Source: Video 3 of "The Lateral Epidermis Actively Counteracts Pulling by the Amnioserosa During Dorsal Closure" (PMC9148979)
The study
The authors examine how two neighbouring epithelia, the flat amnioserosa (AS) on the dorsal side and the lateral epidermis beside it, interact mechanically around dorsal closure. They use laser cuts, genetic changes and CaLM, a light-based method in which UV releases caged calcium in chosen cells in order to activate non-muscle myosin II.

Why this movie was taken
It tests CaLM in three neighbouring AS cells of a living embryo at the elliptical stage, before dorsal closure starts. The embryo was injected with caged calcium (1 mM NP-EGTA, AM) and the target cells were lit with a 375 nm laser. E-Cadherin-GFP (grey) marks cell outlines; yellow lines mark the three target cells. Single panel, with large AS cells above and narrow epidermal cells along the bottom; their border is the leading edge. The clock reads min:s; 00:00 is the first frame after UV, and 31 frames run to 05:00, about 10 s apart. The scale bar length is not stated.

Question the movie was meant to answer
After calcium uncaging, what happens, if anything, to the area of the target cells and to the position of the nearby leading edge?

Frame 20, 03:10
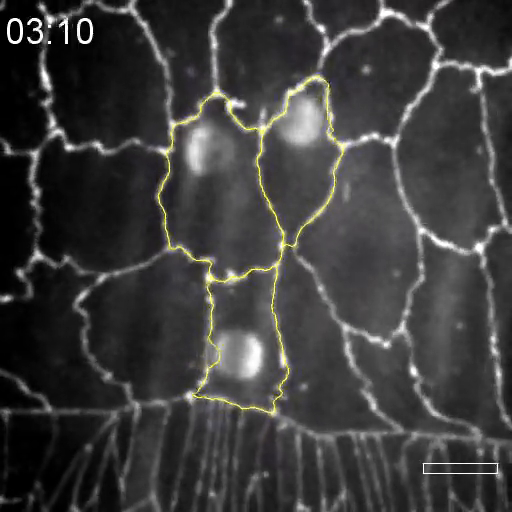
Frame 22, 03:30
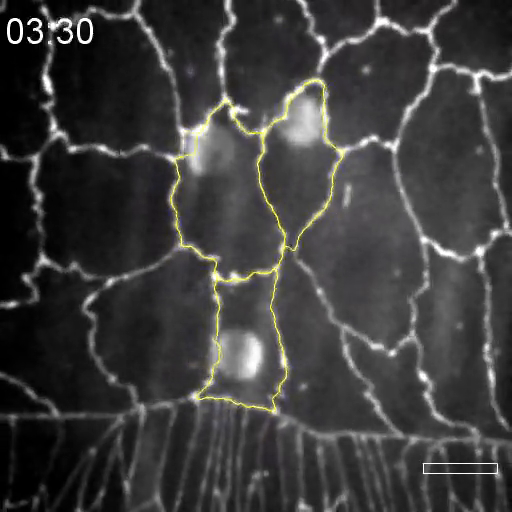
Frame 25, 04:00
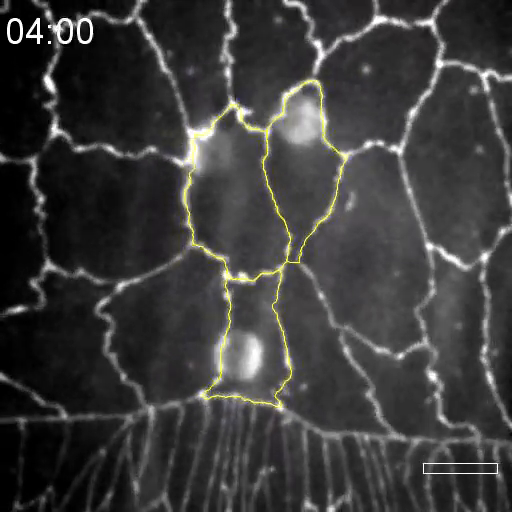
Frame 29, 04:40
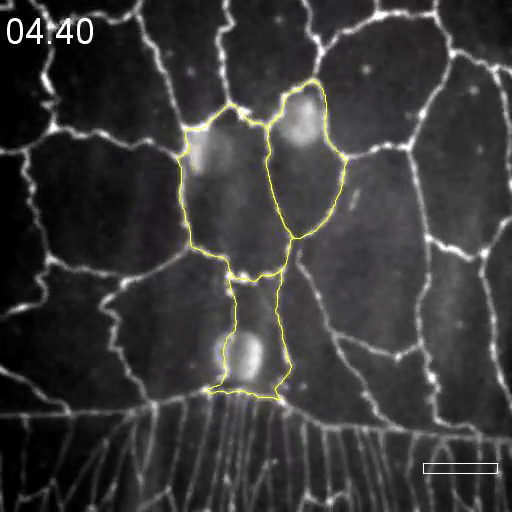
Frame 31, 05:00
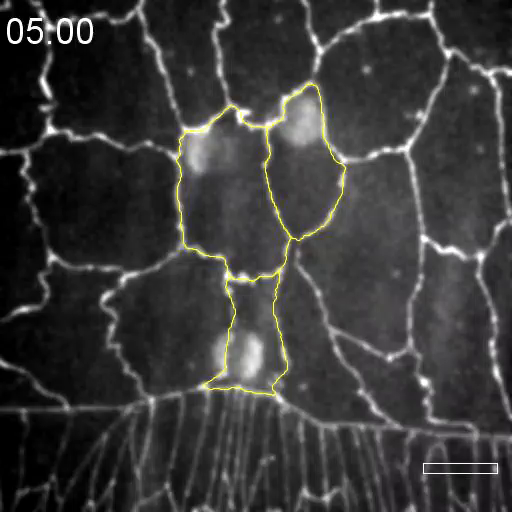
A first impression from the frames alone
A short E-Cadherin-bearing rod appears off the junction and travels with the tissue. Seen: a small elongated bright object, separate from the junction, appears at about 03:10, stays roughly parallel to it, shifts ventrally and then away from the target by about a tenth of a scale bar, and is faint by 04:50. The exposure discs and isolated puncta stay fixed, so it is probably in the tissue and not on the vitelline membrane. A small spur sits on the same flank at about 01:00-01:40, while the target is contracting, and the rod later appears near where that junction lay at its outermost. Inference: it could be a pinched-off junction fold, an E-Cadherin-rich tubule being internalised, or a fold from another depth coming into focus. Other work describes endocytic removal of excess amnioserosa junction length, but a free rod persisting for over 1.5 min is not explained by the background. The link to the earlier spur is a guess.

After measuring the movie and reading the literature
Short cadherin rod appears beside a contracting cell
In one fly embryo a single short rod of the adhesion protein E-cadherin appears beside a junction, moves with the tissue for about 100 seconds and fades, most likely a membrane tubule or junction fold of a kind already described in this tissue.

The decisive tests, a z-stack, a membrane marker and a block of endocytosis, cannot be run on this file. What follows establishes one object in one embryo, not its cause.

After three amnioserosa cells were made to contract by calcium uncaging, a bright rod of E-Cadherin-GFP appeared in the untreated cell beside the upper right target. It is real. It is a trace at 03:00, clear at 03:10, nearly as bright as the junction by 03:20 and a smudge by 05:00, with a peak of up to 119 grey levels against a local variation of 2-3. It moves about 12 pixels with the nearby vertices while surface dots stay put, so it belongs to the tissue, as the first reader argued.

It has no visible neck or earlier position. The spur seen earlier on this junction vanishes some 80 seconds before the rod arrives, so pinching off was never seen. The figure made from this movie is a maximum projection, in which a tubule or fold that dips outside the slices would look free. General focus did not change, so any depth change was local.

A count across the field found 2 free objects that travel with the tissue: this rod and one round bead. The bead lies beside a junction between two untreated cells and rejoins it. Off-junction cadherin is therefore not confined to treated junctions, though one bead, of a different shape and in the same stressed field, is a weak control.

A test of the junction's signal partly favours the first reader. As the rod appeared, the shared junction shortened from 128 to 105 pixels and lost signal comparable to the rod's, while a control junction did not dim. The rod may well come from this junction. However, junction signal largely returned by 04:40 with the rod still present, which argues against permanent removal.

Such structures are known. Wild-type amnioserosa has cadherin-bearing tubular invaginations, some giving rise to vesicles (PMC2763285), and removes surplus junction by endocytosis (PMC6291457). Only a single timed track beside a contracting cell is added.

The source paper does not mention the rod in what was read; Figure 2B shows 0, 2.5 and 5 minutes, missing it. None of 4 other movies shows a clear example, but none repeats this treatment.

I conclude that a still-attached tubule or fold is most likely (about 75%, inferred). A fully detached piece remains possible at about 13%, and one caused by the neighbour's contraction at about 9%.

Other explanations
(1) Fully detached piece or endocytic carrier from the treated junction, about 13% (raised after the budget test). For: next to a contracting cell, earlier spur on the same flank, junction loss of similar size, no visible neck. Against: pinching never seen, 80 s gap after the spur, appearance about 13 px away, junction signal partly recovers. (2) Structure unrelated to this junction, such as a basal protrusion or underlying cell coming into view, about 8%. For: abrupt onset, and no requirement for a neck; against: roughly parallel to the junction and nearly as bright. (3) Vitelline or surface debris, about 2%: against, it moves while surface dots stay within 1 px. (4) Codec or display artefact, about 2%: the file is compressed and blocky, but the rod exceeds 20 SD for about 10 frames and changes position and tilt smoothly.

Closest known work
PMC2763285 (opened by keyword) is nearest: DE-cadherin in wild-type stage 13-14 amnioserosa lies in tubular membrane invaginations, mainly in the junctional plane, some basal; DEcad-GFP filmed every 10 s shows putative vesicles, some emerging from a tubule. Same: tissue, marker, elongated off-junction cadherin. Different: no uncaging, and no lifetime or single-rod track in the passages read. Left as new: one timed track (about 100 s) beside a cell made to contract. PMC6291457 (opened in part): amnioserosa removes excess junction length by Rab5-dependent endocytosis; no free rod in the part read. PMC6893293 (opened by keyword): CaLM in amnioserosa; no such rod in the passages read. PMC3753550 (abstract only): tubular endocytosis during apical flattening in Drosophila epithelium. PMC3208594 (abstract only): DE-cadherin uptake during dorsal closure.

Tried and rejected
A first junction budget ended on a fixed image row, which forces apparent shortening as the top vertex moves down; it was replaced by vertex-to-vertex tracing with a control junction. An isolated-object detector recovered the rod but in Videos 2 and 4 returned mostly cut-off junction pieces and overlay lines, so it gives no rate there. One version gave no output, and early windows merged rod with junction. Template tracking of a dot drifted because the template was off-centre; another dot was measured. A global focus step and spur-to-rod continuity were looked for and not found. My earlier statement that Image2 and Image3 concern other experiments was made unopened; both are now opened.

